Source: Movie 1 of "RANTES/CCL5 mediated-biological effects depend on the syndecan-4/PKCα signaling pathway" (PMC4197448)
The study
The authors transfect human umbilical vein endothelial cells (HUV-EC-C) with wild-type syndecan-4, a transmembrane heparan sulfate proteoglycan, or with versions mutated in the intracellular domain. They expose the cells to RANTES/CCL5 and test migration, spreading, tube formation and signalling.

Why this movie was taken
It is the wild-type case in the analysis of cell morphology. One live cell is filmed by confocal microscopy (×400), in a single panel. Green is EGFP fused to the intracellular C-terminal end of wild-type syndecan-4, so it reports where the overexpressed protein is. The cell is stimulated with RANTES/CCL5 for 15 minutes. White arrows were added by the authors to point out a place of interest. No clock or scale bar is seen in the frames checked; the frame interval is not stated.

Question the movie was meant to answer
What do the shape and edges of the cell, and the distribution of syndecan-4, do during exposure to RANTES/CCL5?

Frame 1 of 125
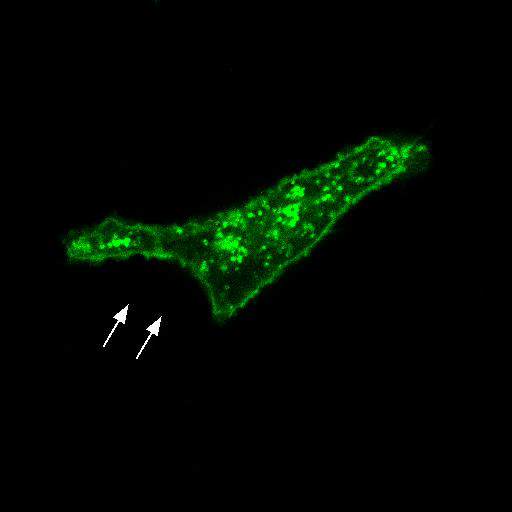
This endothelial cell carries extra syndecan-4, a membrane proteoglycan whose outer heparan sulfate chains can bind chemokines such as RANTES/CCL5, while its short cytoplasmic tail engages PKCα, PIP2 and PDZ proteins in other work. Through that tail, syndecan-4 cooperates with integrins at adhesions and helps steer Rac1-driven actin protrusion, and RANTES/CCL5 also signals through G-protein-coupled receptors such as CCR1 and CCR5. The experiment asks whether the chemokine makes a cell with intact syndecan-4 reshape its edges or redistribute the protein; this movie alone cannot separate the two receptor routes.

At the start the cell is elongated, with a broad body, a narrow process and a pointed corner between them. The margin joining process and corner, toward which the arrows point, curves inward, as edges do when contractile actin pulls between adhered points; no broad lamellipodium fills it. Syndecan-4-EGFP outlines the plasma membrane and also fills many puncta and clusters in the body and process, probably endosomes plus biosynthetic or Golgi carriers, a pool that overexpression may enlarge. The corner holds few puncta. The frame does not show whether RANTES/CCL5 has already been added, so this is the reference shape, not necessarily an unstimulated one.

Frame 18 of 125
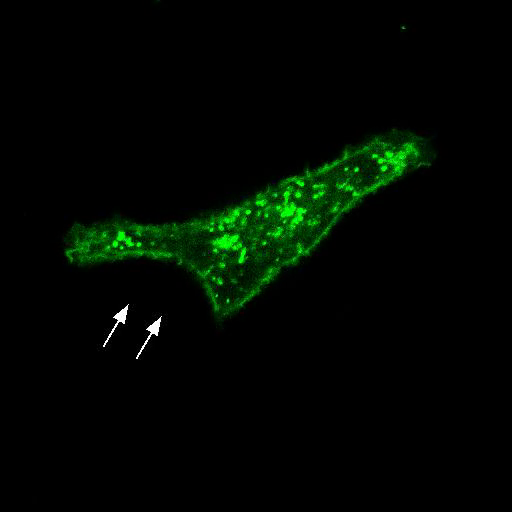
The cell keeps its adhered outline while its syndecan-4 vesicles keep moving inside it. The concave margin at the arrows stays in place with no lamellipodium, so tension there is probably still balanced by the attachments of the process and the corner. At the far end of the body, a thin, faint sheet widens slightly and short spikes appear along the adjoining margin. This suggests local actin-driven ruffling or microspikes, though without an actin marker that is a guess.

The two large syndecan-4 clusters in the body persist, as expected of a Golgi or recycling compartment, while smaller puncta around them rearrange, probably along microtubules. Many puncta near the far end gather into a tighter group close to the active edge, and a few occupy the corner. The gathering could be delivery toward that edge or endosome clustering; movement through the optical plane could also contribute. The membrane outline shows no clear loss of syndecan-4, so there is no sign yet of bulk internalisation.

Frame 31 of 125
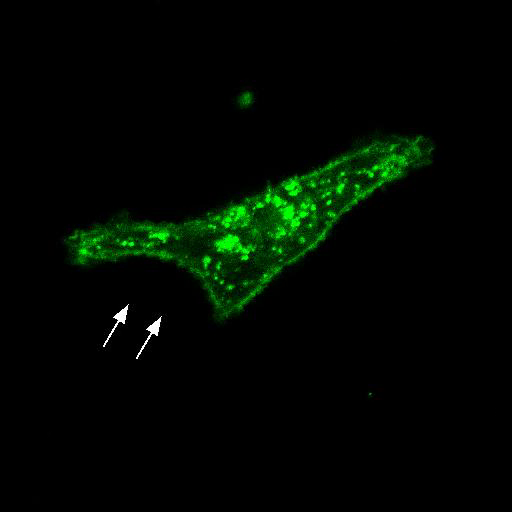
The cell is redistributing its syndecan-4 vesicles along its length while its adhesions hold the overall shape. The tight vesicle group at the far end has loosened, with puncta now strung through the neck between that end and the body. The earlier gathering was therefore transient, which weakens the idea of sustained delivery to that edge. In the process, the single cluster has split, with puncta lying both toward the tip and back toward the body. Vesicles briefly lined up in a row in the body, which fits two-way microtubule transport, though individual vesicles cannot be followed with certainty. The two large clusters remain in place.

The far end keeps refolding its thin margin without net advance, and a faint flap shows on the process edge opposite the arrows, probably low-level actin ruffling. The concave margin is still unfilled, and syndecan-4 still outlines the membrane. Vesicle traffic is thus far outpacing shape change, and nothing here ties it specifically to RANTES/CCL5.

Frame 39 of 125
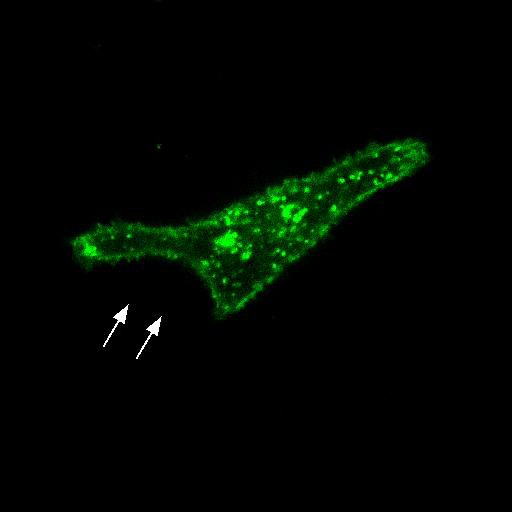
The cell rearranges syndecan-4 vesicles in its process and then begins to draw in its edges. The shaft puncta thin out, steeply after frame 34, while a bright band and then a patch builds at the process tip. Outward transport along microtubules could contribute, but the tip gains only about a third of the punctate signal that the shaft loses. The other vesicles probably returned to the body, fused with the membrane or left the optical plane.

From frame 36 the cell's outline shrinks by about 6%. The thin flap at the far end persists for most of the interval, then is lost abruptly, leaving a smoother, blunter end, and the base of the process narrows by about a fifth. This is probably ruffle collapse and withdrawal, but a focus shift could add to it, since the body clusters also look smaller and the lower membrane line more broken. Short spikes now fringe the process, including its side near the arrows; they could be microspikes or retraction fibres. The concave margin draws back slightly and has no lamellipodium, so the cell shows no spreading there yet.

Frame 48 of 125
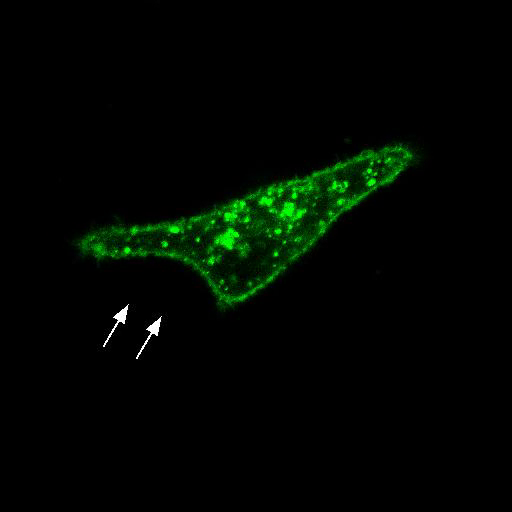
The cell goes on drawing in its edges, then stops, while syndecan-4 vesicles spread out from the patch at the process tip. The outline loses about another 6% by frame 43, with the far end, process and concave margin all slightly withdrawn, and then changes little. Weak retraction is probable, though the dim, grainy membrane around frame 43 suggests a section close to the substrate. The tip patch breaks stepwise into separate puncta that enter the distal shaft, which fits transport back toward the body. Near the far end, puncta keep regrouping, and short rods briefly appear among them; these are probably tubular endosomes or carriers smeared by fast movement during the scan.

Between frames 46 and 48 the cell abruptly looks smoother, with fewer spikes, a darker interior and a crisp syndecan-4 outline. Its tips and corner shorten while the process base becomes wider, so total area hardly changes. So sudden a change everywhere points to an optical section higher above the substrate, not contraction or recruitment of syndecan-4 to the membrane. A bright punctum at the shaft base, hidden since frame 39, reappears in nearly the same place, so some of the apparent vesicle clearing and return was also a change of plane.

The concave margin remains unfilled, so the cell still shows no spreading toward the arrows.

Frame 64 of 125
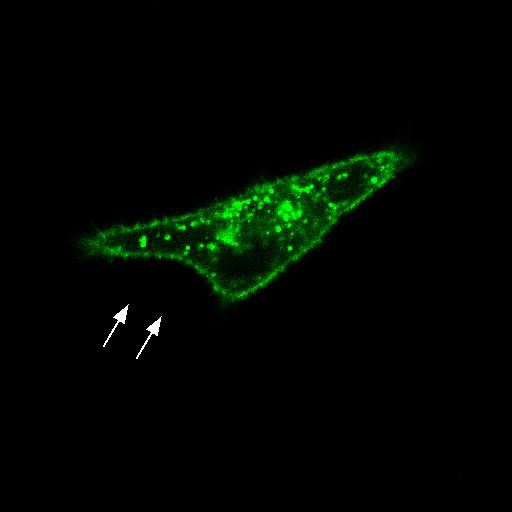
The cell slowly pushes out or thickens along the side opposite the arrows while drawing syndecan-4 vesicles into that part of the body. The margin there, from the process base to the body, creeps outward and widens the base by about a tenth. Its gradual pace fits a shape change better than a sudden focus jump. Puncta form a beaded row along this margin, while the corner and lower body empty. Transport along a microtubule bundle probably contributes, but the growing dark area beside the large clusters may be the nucleus entering the optical section and excluding vesicles. If so, the clusters lie next to the nucleus, which supports the Golgi or recycling-compartment reading. In the process, puncta gather into a bright pair that persists, probably docked or fusing endosomes.

Both tips gradually fade to haze beyond a crisp syndecan-4 outline. The cell's thin ends may be dropping below the section, so further retraction is not clear. Short spikes still fringe the process and adjoining margin, so they are probably real microspikes rather than purely an effect of imaging near the substrate.

The concave margin barely changes and fills with no lamellipodium. The membrane keeps its syndecan-4, with no sign of bulk internalisation.

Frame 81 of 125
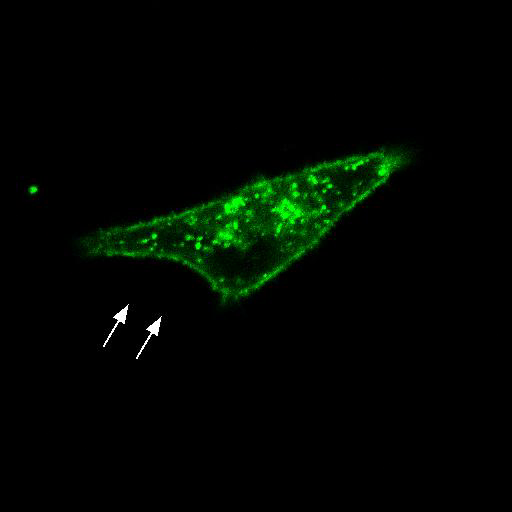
The cell keeps broadening where the process joins the body and consolidates some of its syndecan-4 vesicles there. The margin opposite the arrows creeps further outward while the distal process narrows, so the process becomes a taper; cytoplasm and membrane may be shifting toward the body, though actin-driven advance would look similar. The beaded row along this margin becomes a compact third cluster, which then persists. Microtubule motors probably gather these vesicles, and some may fuse, though tethering without fusion would look the same. The bright pair in the process loses its form early, leaving scattered puncta, so the docking or fusion I proposed at frame 64 was at most short-lived. Puncta also move through the neck, and some sit at the far tip by the end. The dark area beside the older clusters persists, supporting the nucleus reading.

A long, thin fibre extends from the far tip, changes angle and then fades, probably a filopodium or a loose retraction fibre swinging through the section. Fine fibres also appear at the corner, probably retraction fibres. The neck's small indentation smooths out, perhaps as the membrane relaxes or the section shifts. A fluorescent particle drifts in from beyond the field, outside the process tip, so it was not seen to leave this cell.

The concave margin stays unfilled and the membrane keeps its syndecan-4, so the change of outline is not on the side of the arrows.

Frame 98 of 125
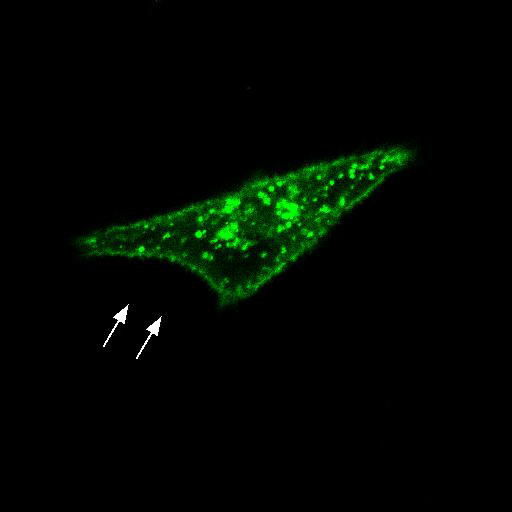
The cell keeps its three syndecan-4 clusters while loose vesicles redistribute around them and the process base broadens further. The cluster nearer the far end rounds up from a ragged group, briefly looks ring-like, then becomes a compact mass, probably by tethering or fusion of endosomes. The bright patch at the far tip breaks into puncta that string back toward the neck, again short-lived accumulation rather than lasting delivery.

Both tips regain definition, the membrane line broadens and puncta appear in and around the dark, probably nuclear, area. A section nearer the substrate explains these together. The tips regain little length, however, so some of their shortening was probably real. The base of the process widens by about a tenth, mainly because the margin opposite the arrows keeps moving outward. That advance continued while the section apparently rose and now as it falls, which argues against focus as its only cause. The corner's fine fibres are clearer and probably help anchor it.

The bright particle outside the cell reaches the process tip, stays there for several frames, then disappears. It came from beyond the field, so it may be debris or membrane from another cell; uptake, detachment and loss of focus cannot be told apart.

The concave margin moves outward only very slightly near the process base and remains unfilled.

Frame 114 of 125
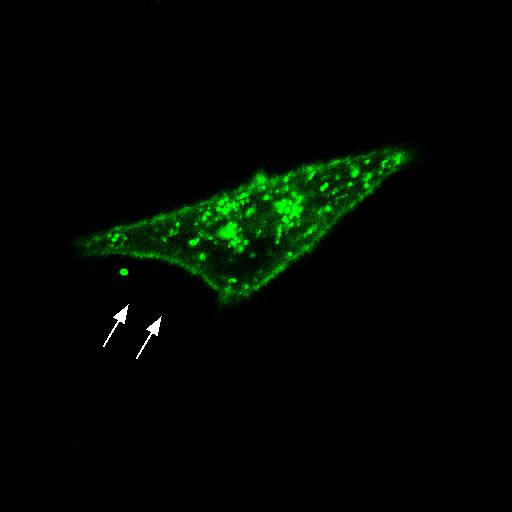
The cell pushes out a small, local bump on the margin opposite the arrows while two of its syndecan-4 clusters loosen. The bump begins as a slight swelling, sharpens about a third of the way through the interval and then persists, carrying syndecan-4-bearing membrane. It is probably a small actin-driven ruffle or microspike base, though a bleb cannot be excluded without an actin marker. The rest of this margin still creeps outward, but more slowly, and the process base widens only a little more.

The third cluster separates into distinct puncta, and the one nearer the far end becomes granular and grows a beaded tail toward the lower margin. This favours tethered vesicles over the fusion I allowed earlier; the tail probably follows a microtubule. From about frame 108 more puncta gather in the process, roughly doubling its punctate signal, with some near the tip; these are probably vesicles arriving from the body, unless they rose into the section.

A bright particle appears outside the concave margin, already separate from the cell, and shifts slightly toward the process tip. No budding is seen. If it is the earlier particle, that one was not taken up, but identity is uncertain.

The concave margin remains unfilled, so the clearest protrusion is away from the arrows.

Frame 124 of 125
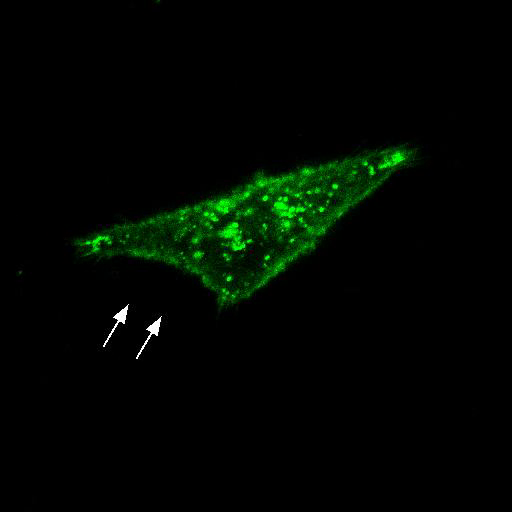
The cell ends the movie with syndecan-4 vesicles gathered at both tips, but with no spreading sheet at the arrows. In the process, puncta move stepwise from the shaft into a bright tip patch, while others collect at the far tip as the neck empties. This is probably outward microtubule transport, although the tips gain less punctate signal than shaft and neck lose, and earlier tip patches proved temporary. The cluster nearer the far end loses its beaded tail, then breaks partly into small puncta, again favouring tethered vesicles over fusion.

The bump opposite the arrows rounds up and brightens, then flattens by the end, so it was short-lived, perhaps a ruffle or small bleb. The wider margin around it has stopped advancing. The last frame also shows a broader membrane line and fringed tips, as in a section nearer the substrate, which could exaggerate the loss of the bump and the gain at the tips.

A particle, probably the same one, overlaps the concave margin, then appears free again before blurring out, which argues against uptake at that contact.

Across the movie the cell both moved its syndecan-4 vesicles and changed shape: its ends drew in, and the base of its process became about 1.4 times as wide, mostly on the side away from the arrows. Without an unstimulated comparison, none of this can be assigned to RANTES/CCL5.

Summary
This endothelial cell stayed attached while syndecan-4-EGFP vesicles moved continually inside it and its outline slowly changed. Syndecan-4 sits at the plasma membrane, where in other work it cooperates with integrins and where heparan sulfate captures RANTES/CCL5 on endothelial cells [PMC4367157], and in internal compartments, probably endosomal and Golgi. The 125 frames contain only 75 different images, because many frames are repeated; if they span the 15 minutes, each image lasts about 12 s, so anything faster is unresolved.

Early on (frames 1–36), both ends were blunt, the far end refolded a thin margin without net advance, and vesicles spread along the neck and process. Between frames 36 and 43 the cell drew in its edges and its outline lost about 11% of its area. Between frames 46 and 48 it abruptly looked smoother with little change in area, largely because the optical section shifted. From then to about frame 114 the margin opposite the arrows moved slowly outward. The base of the process widened to about 1.4 times its first width while the distal process narrowed, so the cell became a smooth taper and regained much of the lost area. By frame 81 a third vesicle cluster had formed near that margin; it later loosened (frame 114). A small bump sharpened there around frame 104 and had flattened by frame 124.

The final frame again resembles a section near the substrate, yet both ends remain shorter and narrower than in frame 1 and the corner sits inward, so some retraction was probably real.

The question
The movie answers this partly. It describes what the cell did, but without a marked addition time or an unstimulated cell it cannot show that RANTES/CCL5 caused any of it; the paper's other three movies are also of stimulated cells. The authors' caption says the arrows show membrane protrusions. Near them I find only short spikes on the process (frames 39–64) and a small movement of the concave margin: near the process base it drew back by under a fifth of the process width by frame 43, then returned slowly to about its starting position by frame 124. No lamellipodium filled it. The clear outward movement was on the opposite side (compare frames 48, 81 and 114). It was gradual and continued through focus shifts in both directions, so it is probably real, but widening of the cell at one height cannot be told from spreading on the substrate. Syndecan-4 stayed along the whole membrane, with no sign of bulk internalisation or lasting polarisation. Its vesicles regrouped repeatedly, including at both tips in frame 124.

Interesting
Ends drew in first, then the process base broadened on one side only. This could be adhesion release at the ends followed by redistribution of membrane and cytoplasm, or local actin-driven protrusion. I am fairly confident of the shape change and unsure of the mechanism. Lifeact and paxillin imaging in z-stacks, with and without chemokine, would decide.

Vesicles gathered at the tips and dispersed again (process tip, frames 36–46; far tip, frames 81–98), then occupied both tips at frame 124. Focus changes exaggerate these swings. This could be recycling of syndecan-4 to adhesion sites; in fibroblasts its phosphorylation and syntenin binding control integrin recycling [PMC3605578]. The PDZ-binding EFYA motif lies in the conserved C2 end of the tail [PMC8268284], so EGFP fused beside it might disturb such traffic. Labelled Rab11, nocodazole and a tag placed elsewhere would test it.

Two large clusters persisted beside a dark, probably nuclear, area while small puncta moved around them; they later became granular. They may be Golgi or recycling endosomes enlarged by overexpression; in muscle cells syndecan-4 is found in Golgi and endosomes [PMC4467083]. I am moderately sure of the location and unsure of the identity. Nuclear, Golgi and Rab11 markers, plus endogenously tagged syndecan-4, would decide.

Fluorescent particles drifted outside the cell from early on. One entered from beyond the field (frame 68) and reached the process tip, and a similar one overlapped the concave margin and came free (frames 111–123). Debris or membrane from other cells is more likely than shedding by this cell, since no budding was seen; the EGFP tag is cytoplasmic, so ectodomain cleavage alone would not release it. Faster z-stacks would help.

